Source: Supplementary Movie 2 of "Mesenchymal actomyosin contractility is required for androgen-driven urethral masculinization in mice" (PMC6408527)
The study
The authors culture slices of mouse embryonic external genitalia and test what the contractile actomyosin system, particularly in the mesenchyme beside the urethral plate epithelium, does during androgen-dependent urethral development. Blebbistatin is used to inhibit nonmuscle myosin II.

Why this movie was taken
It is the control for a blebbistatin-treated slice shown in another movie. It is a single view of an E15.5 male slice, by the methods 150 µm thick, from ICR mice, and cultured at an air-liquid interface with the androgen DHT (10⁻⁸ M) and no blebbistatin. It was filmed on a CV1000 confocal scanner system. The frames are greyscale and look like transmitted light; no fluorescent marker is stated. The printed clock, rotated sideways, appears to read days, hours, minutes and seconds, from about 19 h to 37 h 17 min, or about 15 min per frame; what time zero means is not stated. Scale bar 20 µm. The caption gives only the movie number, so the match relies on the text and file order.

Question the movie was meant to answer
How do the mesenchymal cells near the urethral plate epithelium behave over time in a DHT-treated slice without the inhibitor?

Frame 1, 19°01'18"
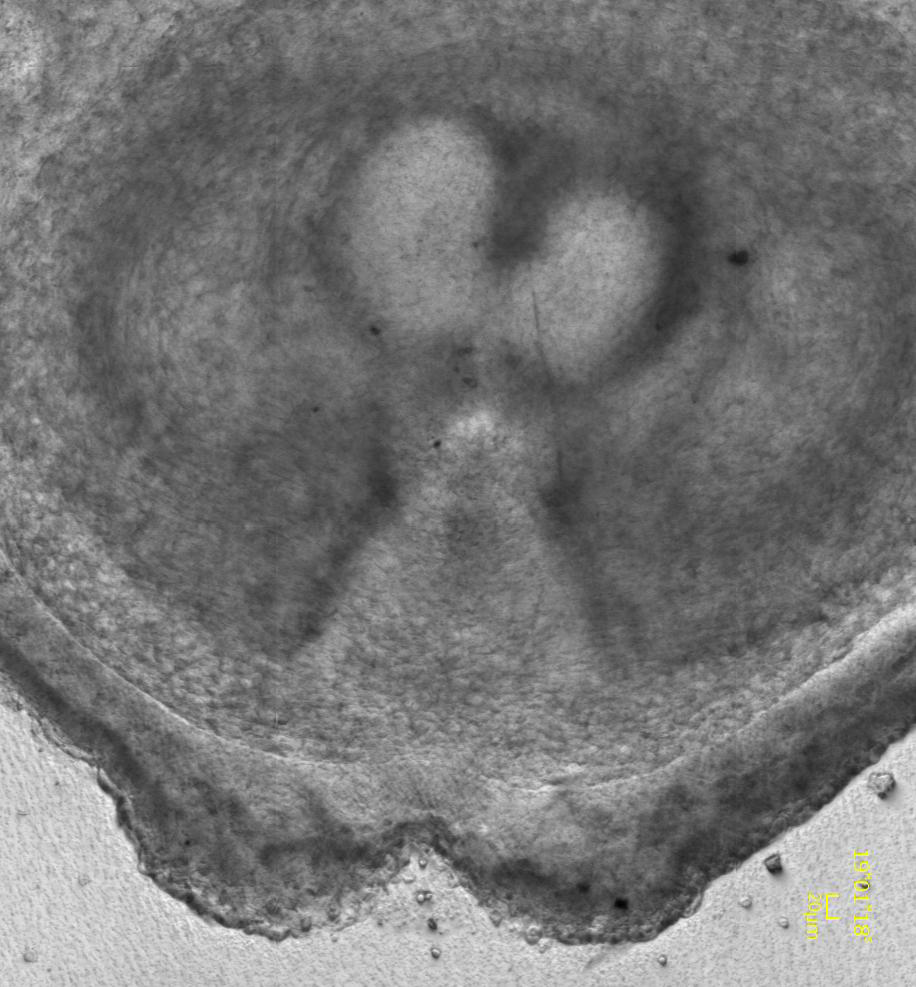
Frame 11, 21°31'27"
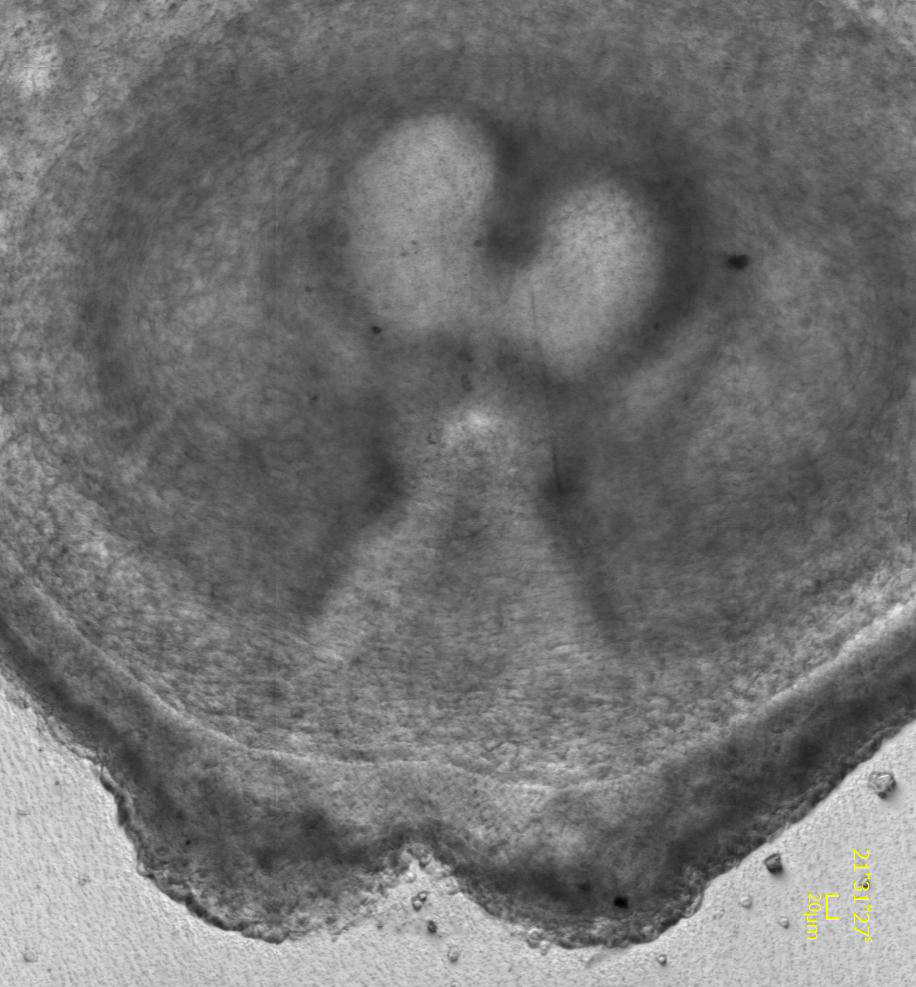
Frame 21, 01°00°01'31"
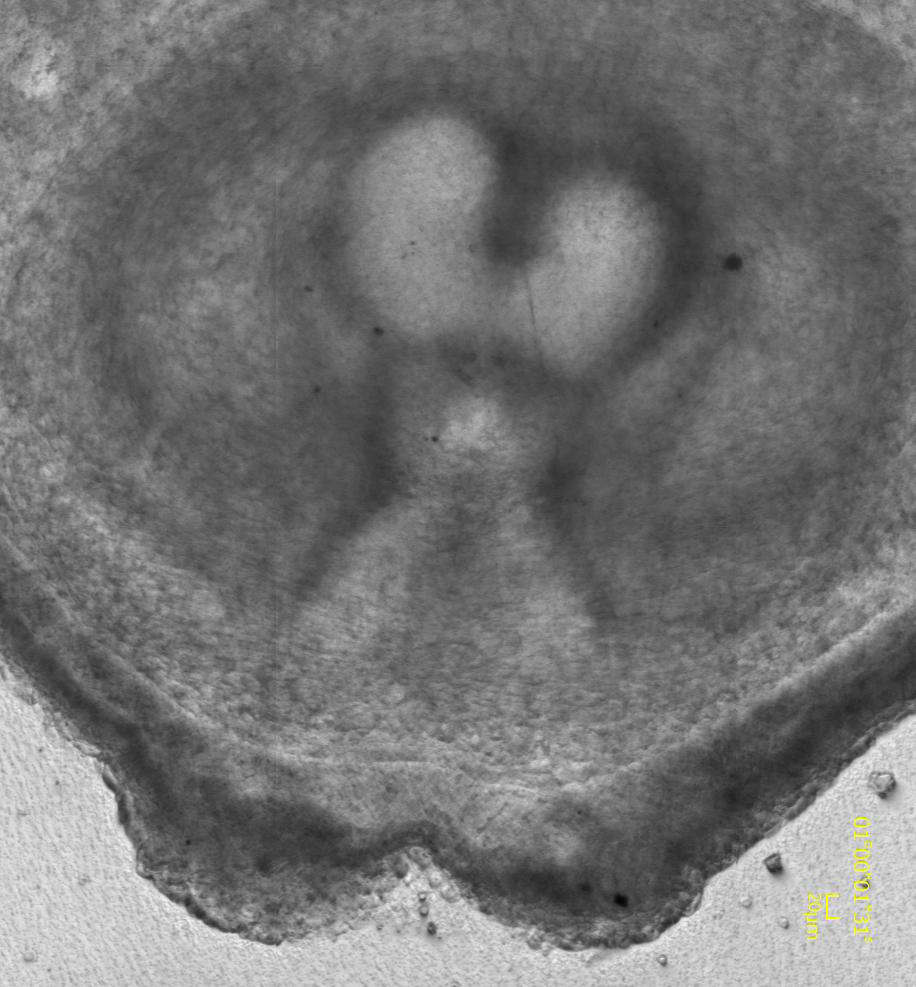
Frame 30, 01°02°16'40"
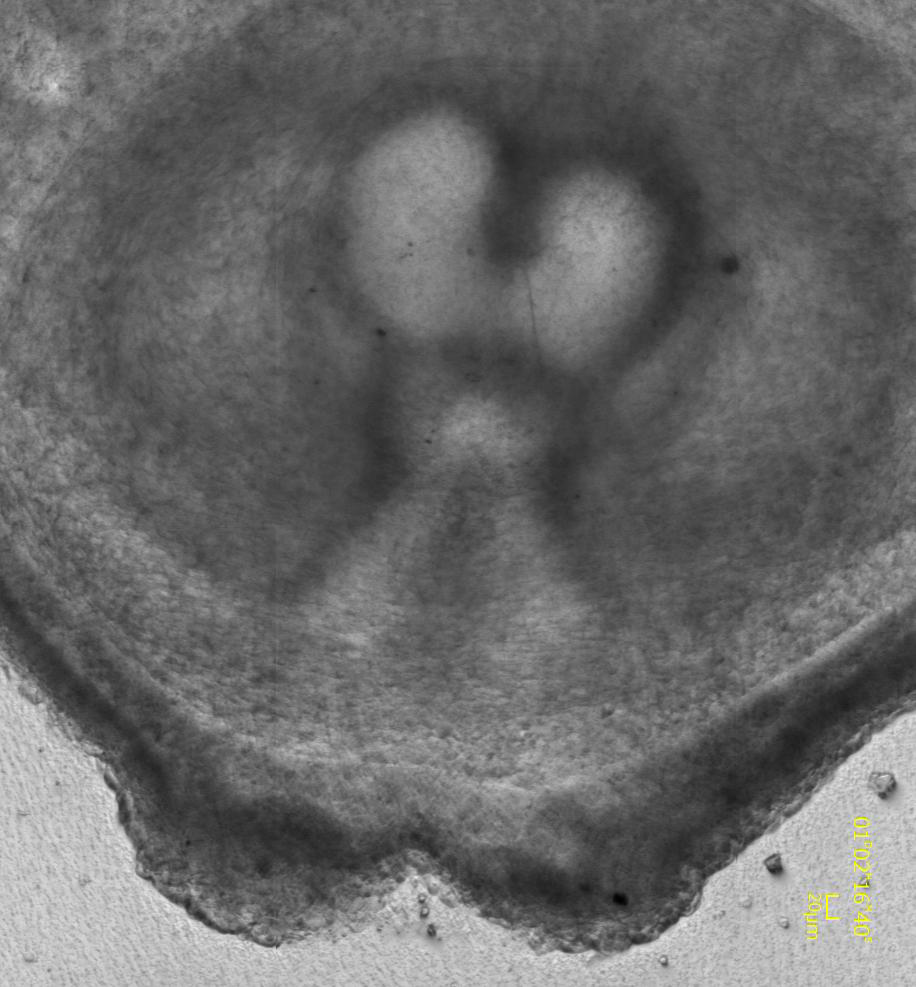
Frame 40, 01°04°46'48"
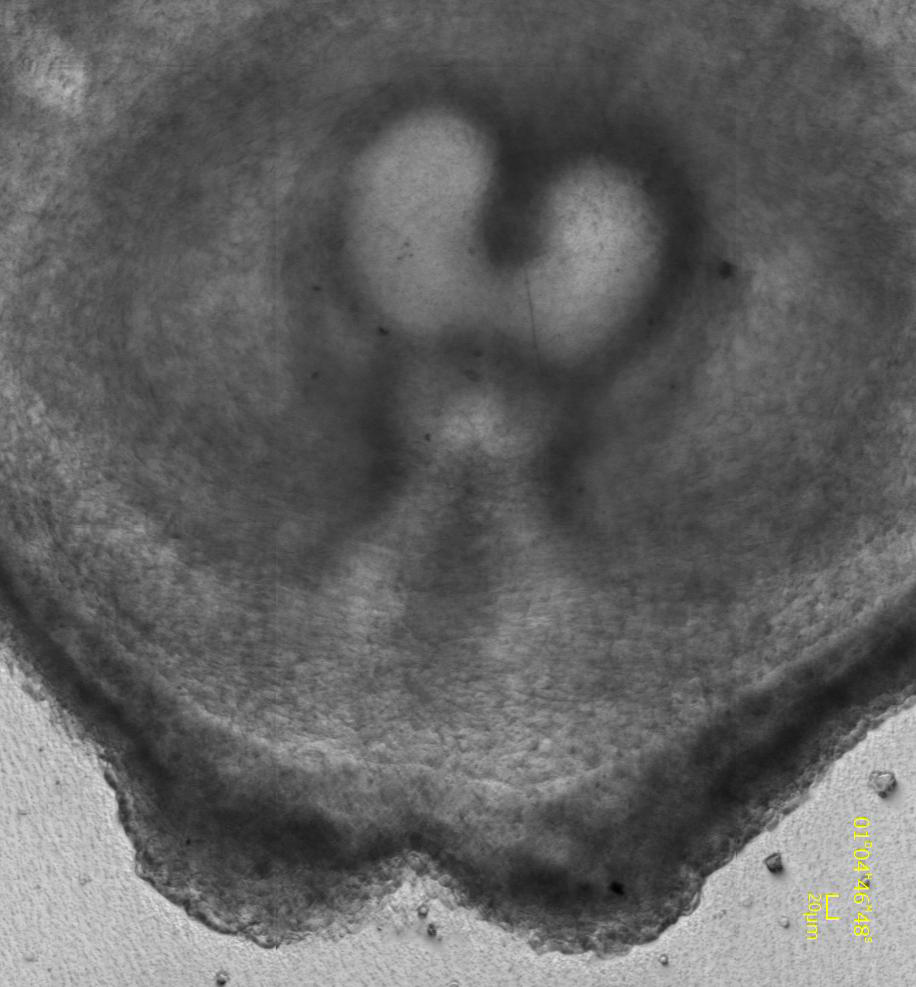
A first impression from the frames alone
Opposed mesenchymal streams turn deep and build a dorsoventrally elongated core, a geometry like convergent extension. Seen: tissue grain flows inward from both sides, turns toward the apical patch at the midline, and a dark core elongated along the dorsoventral axis appears by about frames 11-21 and sharpens to the end. Transverse striations lie along the inflow and perpendicular to the core's long axis. Known: in convergent extension, cells elongated along the converging axis intercalate and the tissue lengthens at right angles to it. Inference: besides simple medial migration, the periurethral mesenchyme may intercalate mediolaterally and extend into a septum between urethra and surface. Passive pulling of aligned tissue, or piling up out of plane, could look the same.

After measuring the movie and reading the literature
Genital mesenchyme converges and compacts, barely lengthening
In one DHT-treated slice of mouse embryonic genitalia, tissue flows in from both sides, turns deep at the midline and forms a dense-looking strip mainly by losing area, while only the tissue nearer the skin is clearly stretched lengthwise.

What counts against convergent extension comes first. Its key test, following neighbours in three dimensions, cannot be run here. The strong lengthening seen in this slice was not repeated in the second DHT slice (0 of 1), and modest lengthening also occurred under blebbistatin.

In male mouse embryos the urethra separates from the ventral skin as mesenchyme from both sides meets at the midline. This movie shows that meeting in one DHT-treated slice. The flow is real: opposed medial streams of about 3-4 µm/h turn deep over a still background. The method recovered an imposed strain.

Convergent extension predicts that tissue narrowing across the midline lengthens at right angles. I followed patches for 18 hours. Area fell in 4 of 4 midline patches, but only the two ventral ones clearly lengthened. Tissue feeding the core narrowed to 0.54 with a length of 1.03. The ventral band narrowed to 0.46 and lengthened to 1.39, still losing 36% of its area. Shifted boxes gave the same answer. Convergence therefore goes mostly into compaction or thickening, which transmitted light cannot tell apart.

The dark core does not lengthen by stretching. Its darkness doubles and its ventral edge advances against the tissue's own motion, so new tissue darkens and joins it. Its half-maximum length does not grow steadily. The image also loses sharpness, and the striations are no more coherent than empty background.

In the second DHT slice tissue also converged: in frames 85-158, all four boxes narrowed to 0.81-0.87 and lost 5-17% of their area, with lengths of 1.06-1.09. In the blebbistatin slice, area stayed at 0.97-1.09 with lengths of 1.07-1.14. Loss of area, more than lengthening, separates these slices, but there are only two against one, so myosin dependence of the strain is not shown here. The paper's larger counts concern outcome and condensation.

In the authors' tracked crop 92 of 982 neighbour links were lost in 1.5 hours, more than a smooth deformation predicts (2.7-5.1% depending on assumed noise). The crop covers only the left side, so intercalation in the core or band is untested.

The paper already reports migration towards the urethral plate, condensation and a seam, and its histology shows packed cells elongated towards the midline. A later slice study reports medial migration filling the ventral gap. What is left is a measured description, in one slice, of a compacting core beside a stretching ventral band. Passive stretching is my inference. Labelled three-dimensional tracking of that band, with density and thickness, would decide.

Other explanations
1. Convergent extension by mediolateral intercalation, in the ventral band only: about 10%. The decisive test, 3D neighbour tracking in the band and core, cannot be run on this movie. For: DV 1.39 with ML 0.46; DV gain is ~42% of the logarithmic ML shortening in the band but ~5% in the core-feeding patch. Movie 4 track dots: 92 of 982 neighbour edges lost in 1.5 h (9.4%), against 2.7% for a smooth map plus 1.1 µm noise and 5.1% with 2.2 µm noise; Movie 5: 149 of 3026 (4.9%) against 3.3% and 6.7%. Against: the excess shrinks with the noise assumed, links are mine, and dots cover only the left lateral field; strong extension is not repeated in Movie 1 (0 of 1); and DV stretch of 1.07-1.14 persists under blebbistatin, so a modest DV stretch does not need the opposed streams.
2. Shadow, defocus or thickening as the only cause of the core: about 10%, likely contributory. For: sharpness falls. Against: strain is texture-based and present in 6 of 6 blocks; lateral tissue keeps its brightness (102 to 103) while the midline darkens.
3. Core is residual urethral epithelium: under 10%. Against: epithelium is bright in Movie 1 and lateral tissue is carried inwards. No marker.
4. Drift or whole-slice shrinkage: under 3% (still background, local anisotropic strain).

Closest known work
Nearest: PMC6408527 (source, opened). Same medial movement, condensation and seam, and less of it with blebbistatin; it gives no strain, deep turn or in-plane extension. Left as new: the measured area loss and the difference between a compacting core and a stretching ventral band, in one slice.
PMC11623300 (passages read): E15.5 150-µm penis slices; Nr5a1-lineage cells migrate medially and fill the ventral space where the urethra was open; no strain or intercalation in the passages read.
PMC4523177 (passages read): ROCK/myosin II-driven condensation with cell shape change in chick pharyngeal mesenchyme; other organ, and cell density falls there.
PMC4388528 (abstract opening only): palate fusion by epithelial convergence and intercalation with orthogonal displacement; epithelium, not mesenchyme.
PMC9379613 (keyword search): no match for actomyosin, migration, condensation or convergent.

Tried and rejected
Drift and global shrinkage. Tracking bias. Core as a stretching material body (its ventral edge moves against the flow). Box choice as the cause of the ventral stretch (robust). Grain as evidence (background coherence as high). Neighbour exchange from the authors' dots: excess in Movie 4 depends on assumed noise. Strong DV extension as a DHT hallmark: not repeated in Movie 1, and modest stretch present under blebbistatin. Five searches on genital mesenchyme or midline flow and two on intercalation or condensation flow found no convergent-extension report for this tissue; titles and abstracts of open papers only.

